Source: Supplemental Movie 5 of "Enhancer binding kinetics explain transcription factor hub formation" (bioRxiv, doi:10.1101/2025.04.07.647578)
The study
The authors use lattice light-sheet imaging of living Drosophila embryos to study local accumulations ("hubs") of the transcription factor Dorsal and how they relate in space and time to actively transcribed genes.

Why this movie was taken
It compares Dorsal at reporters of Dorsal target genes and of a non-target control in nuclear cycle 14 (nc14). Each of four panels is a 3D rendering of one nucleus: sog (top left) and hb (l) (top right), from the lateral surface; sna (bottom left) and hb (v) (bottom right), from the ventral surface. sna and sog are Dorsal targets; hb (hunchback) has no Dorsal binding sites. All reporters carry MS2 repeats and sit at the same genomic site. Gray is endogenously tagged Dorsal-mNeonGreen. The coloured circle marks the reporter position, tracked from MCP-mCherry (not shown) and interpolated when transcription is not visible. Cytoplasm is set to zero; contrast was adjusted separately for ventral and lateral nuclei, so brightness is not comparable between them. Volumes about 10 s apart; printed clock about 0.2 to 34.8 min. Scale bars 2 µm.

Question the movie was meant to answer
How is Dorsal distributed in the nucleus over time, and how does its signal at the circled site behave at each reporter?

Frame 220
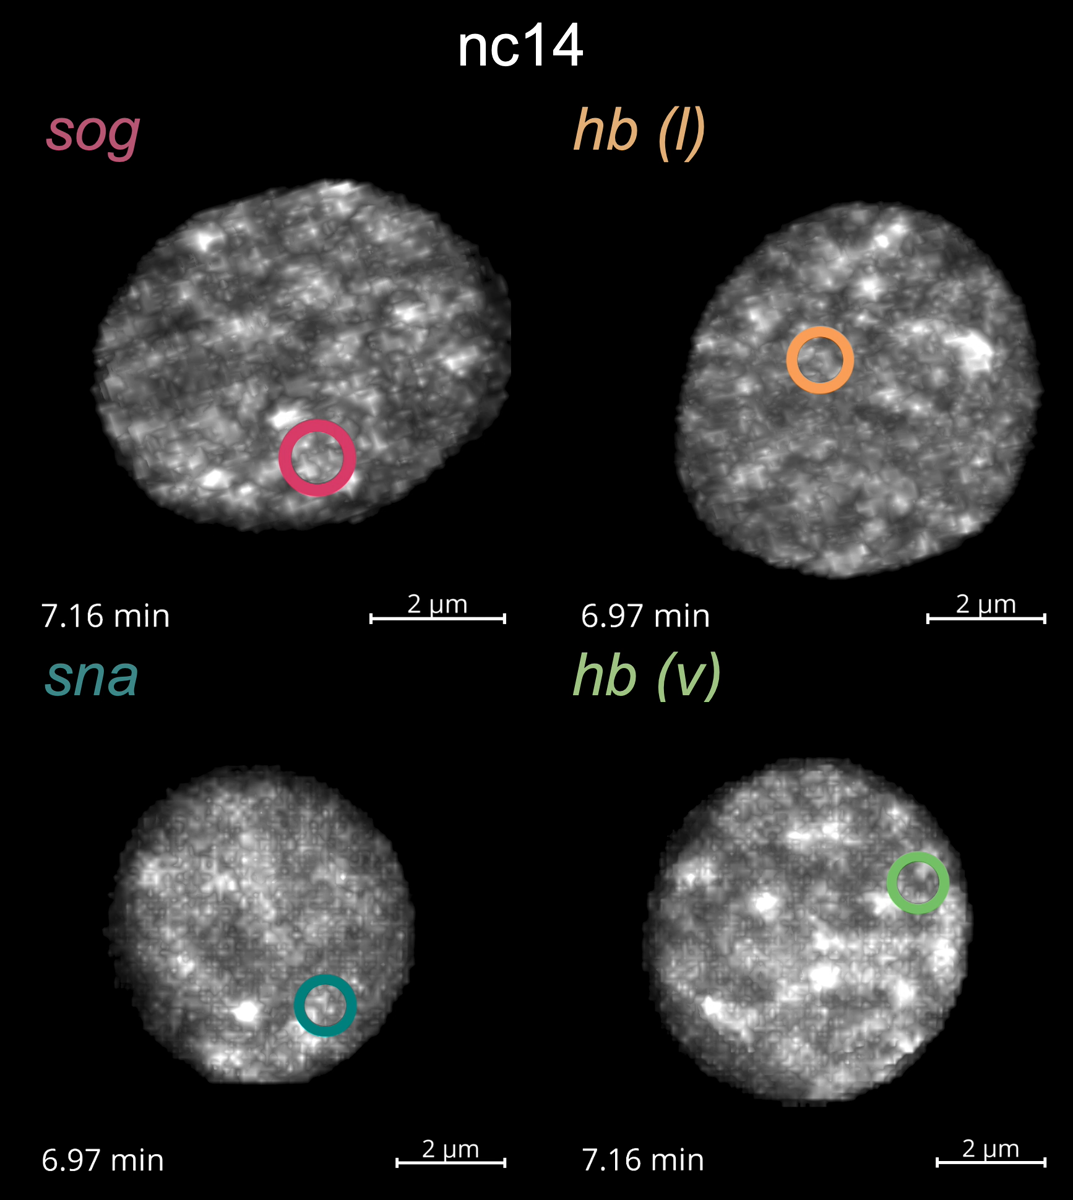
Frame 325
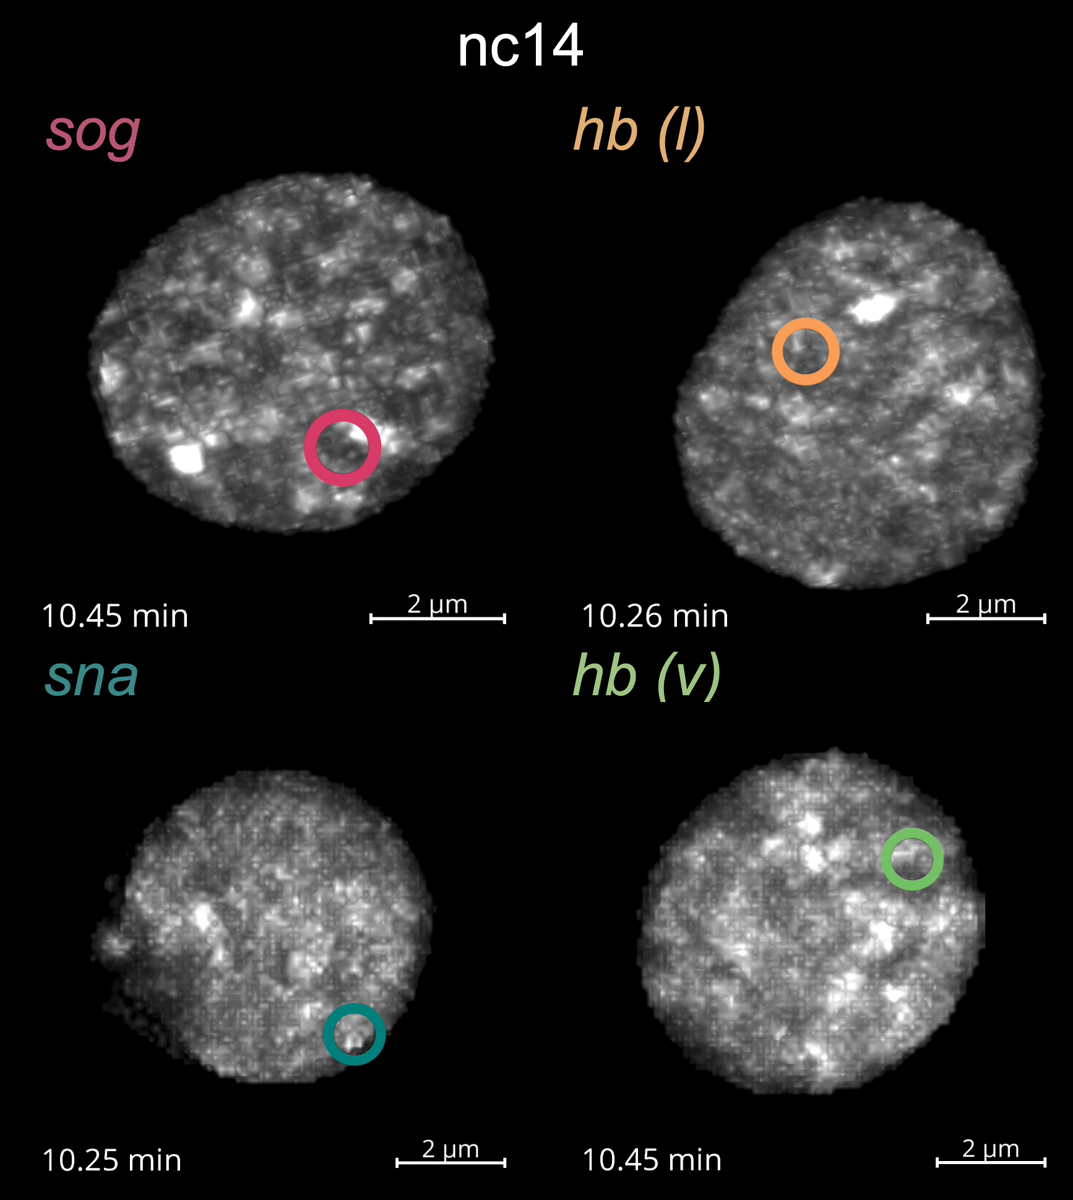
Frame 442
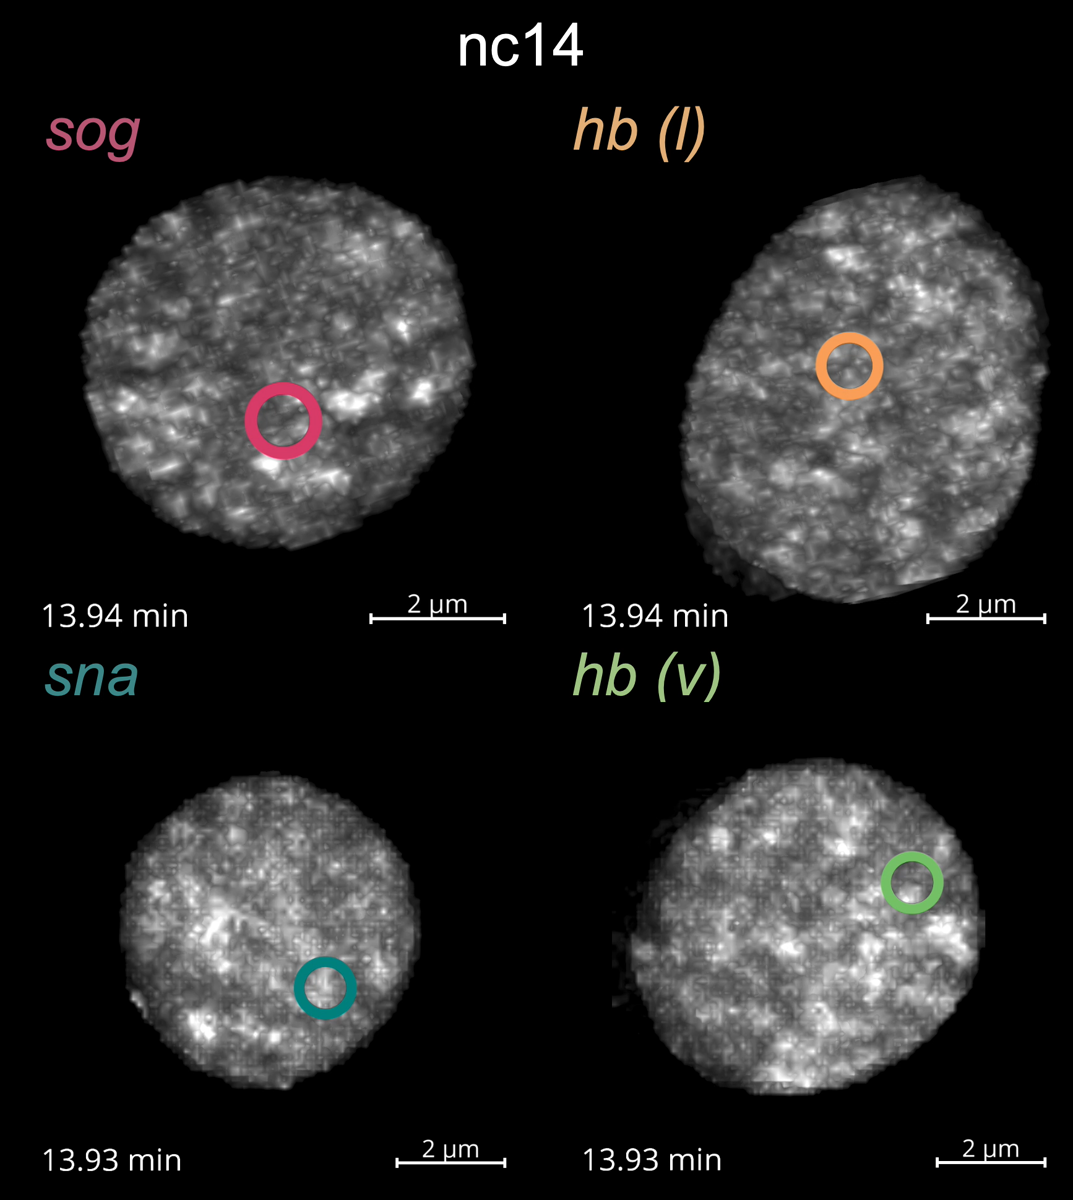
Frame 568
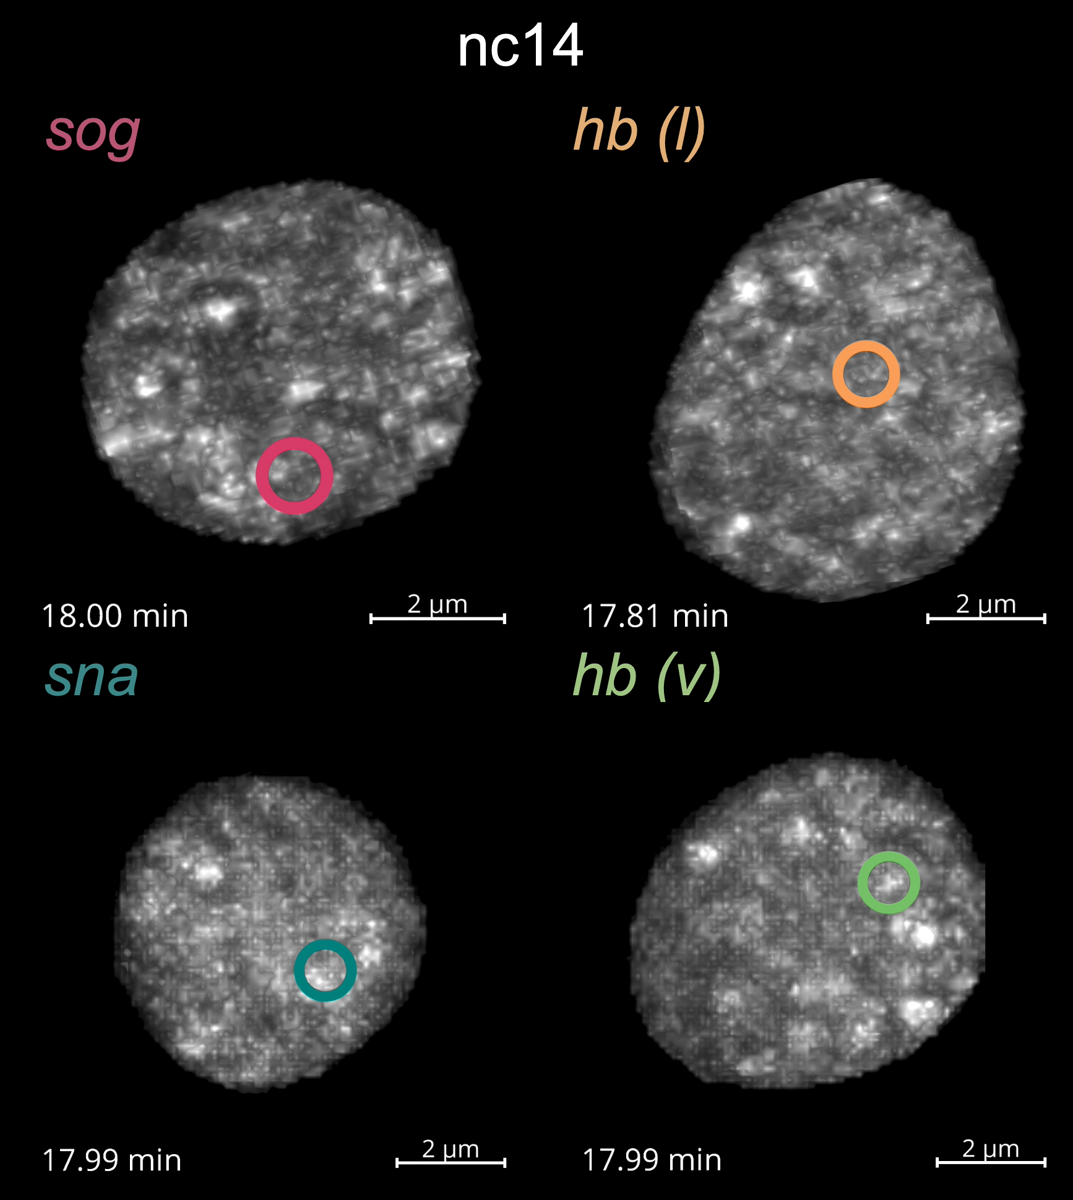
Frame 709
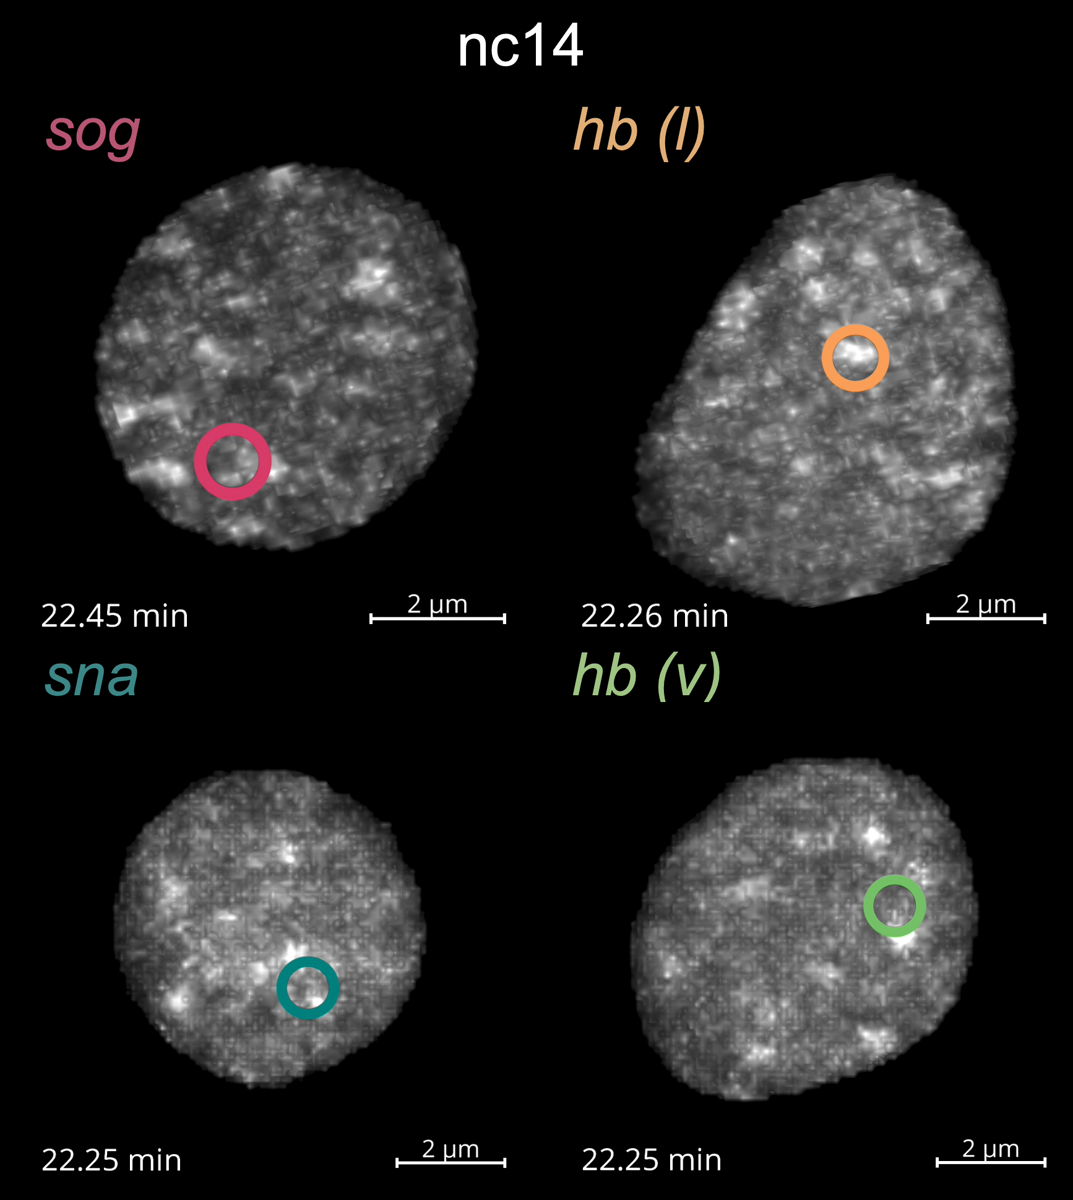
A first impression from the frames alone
Dorsal accumulation and transcription at sna are out of step. Seen: Dorsal at sna is modest and intermittent at about 6-12 min, then near-continuous and strongest at about 14-26.7 min. From the notes on the companion MCP recording (almost certainly the same nucleus), transcription is strongest early and weaker during the heavy Dorsal phase. Inference: a large hub may not be needed for high output. The late hub could mark a permissive, poised or partly repressed enhancer, or bound Dorsal that no longer triggers bursts efficiently. Snail autorepression is one candidate.

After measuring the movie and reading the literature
One nucleus: Dorsal hub outlasts peak snail transcription
In one fly-embryo nucleus the activator Dorsal is densest at a snail reporter about ten minutes after the reporter was transcribing hardest, but about half of the apparent change comes from the gene sitting near the nuclear edge early on, and neither of two other snail nuclei clearly showed a late rise.

First, what is missing: two-channel data exist in these movies for 1 snail nucleus only, no 3D measurement was possible, and the other movies' nuclei were not corrected for edge position.

Snail is switched on in ventral cells by Dorsal, which gathers in dense hubs. The first reader saw a hub at a snail reporter that became strong only after transcription had peaked.

The pairing behind the claim holds. Movie S6 is captioned as sog, but its circle track is identical to the sna panel of Movie S5 at a one-volume offset (r = 1.000; residual under 0.1 pixel).

The order is seen in that nucleus. Both signals rise at about 4.3 min. RNA is brightest at 6-12 min (2.1 times nucleus, partly clipped) and falls to 1.4 by 22-27 min. Dorsal is 1.09 times the nuclear mean at 6-12 min and 1.39-1.44 from 14 to 26.8 min, and absolute grey rises while the nucleus dims.

The contrast is overstated. Early on the locus lies near the dim nuclear rim. Against discs at the same edge distance, Dorsal excess is 0.22 early and 0.40 late (difference 0.19, bootstrap 0.06-0.26), with an early peak of about 0.4 near 10 min. The correlation with RNA is -0.21, not significant against shifted traces, and +0.12 after removing slow trends. Both fall together near 27 min, where position is less certain. The control hb(v), which lacks Dorsal sites, also rises, from 0.94 to about 1.18.

In 0 of 2 other snail nuclei was there a clear late rise. Endogenous sna in S7 is enriched from about 5 to 22 min, with a flat ratio but its highest z at 14-18 min; the S9 reporter has scattered hubs and no late rise on average. In the source figures, sna enrichment is highest at 0-15 min and its example trace has Dorsal and RNA high together early. Version 1 of the preprint ran the suggested cross-correlation: best lag 1.06 +/- 4.94 min at sna in nc14, no consistent delay and wide scatter. This counts against a general rule.

My reading (about 65%, inferred) is that hub occupancy varies between nuclei and is sometimes long-lived, while output follows its own early-peak decline, which other work attributes to rising Snail. That high output does not need the largest hub fits this one nucleus and the paper's statement that hub properties do not robustly predict bursts. That the late hub marks a poised or repressed enhancer is untested.

What remains new is small: one nucleus with a hub outlasting peak output, and an apparently wrong caption.

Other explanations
(1) Rim/projection geometry: explains about half of the rise (0.35 to 0.19). About 15-20% that a 3D measurement removes the rest; the movie is only a 2D render. (2) Snail autorepression acting with Dorsal still bound: compatible with a check, untested here because Snail was not imaged. About 10%. (3) Transcription disperses the hub: alpha-amanitin stabilises dBrd4 and RNAPII clusters, Zelda only slightly; untested for Dorsal. About 5%. (4) Different nucleus in S6: excluded. (5) Bleaching or clipping: rejected; Dorsal grey rises, and clipping underestimates early MCP. (6) Tracking loss: cannot explain low Dorsal while MCP is bright and in the circle, but may explain the drop after 27 min. (7) A neighbouring or overlying hub drifting into the circle: late Dorsal and MCP centroids are 0.09-0.11 um apart versus 0.16 early, but both were confined to the ring and frame-wise offset correlations are inconsistent (-0.47 to 0.51), so not excluded. (8) A nucleus-wide late trend in ventral nuclei: hb(v) also rises; not excluded for part of the effect.

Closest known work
Nearest, opened: PMC12026892 (version 1 of the source): same reporters, Dorsal-MS2 cross-correlation, wide lag spread at sna; it stresses positive coupling. New here: one traced nucleus with the late-hub/early-output order, about half explained by rim position, and the S6 caption mismatch. PMC13651869 (opened in passages; published version): hub metrics do not robustly predict bursts. PMC12402238 (opened in passages): sna MS2 declines in nc14 as Snail rises; Dorsal at the locus not measured in the passages read. PMC10415302 (opened in passages): Zelda, dBrd4 and RNAPII clusters form in sequence and transcription disperses dBrd4/RNAPII; other factors, shorter cycles. Abstract openings only: PMC12135202 (snail proximal enhancer autorepression), PMC10629816 (Dorsal/Twist sites in the distal enhancer).

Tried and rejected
S6 as a different nucleus: rejected. Uncorrected ratio as effect size: rejected, since rotated positions also rose late (5 of 33 as much as the site). First edge-matched run failed, NaNs from a mask broken by the drawn ring; repaired. Burst-scale anticorrelation: not found (detrended +0.12). The strong smoothed lag value (-0.78 near -3.5 min) is not used: two slow trends in one nucleus, not rim-corrected, no null for it. Repeat in S7/S9: no clear late rise, uncorrected; the S9 clock was scaled to 36 instead of 34.1 min, so its bins are about 5% stretched. Missing and not run (calls exhausted): rim correction of S7, S9, hb(v), sog; measurement of S4.

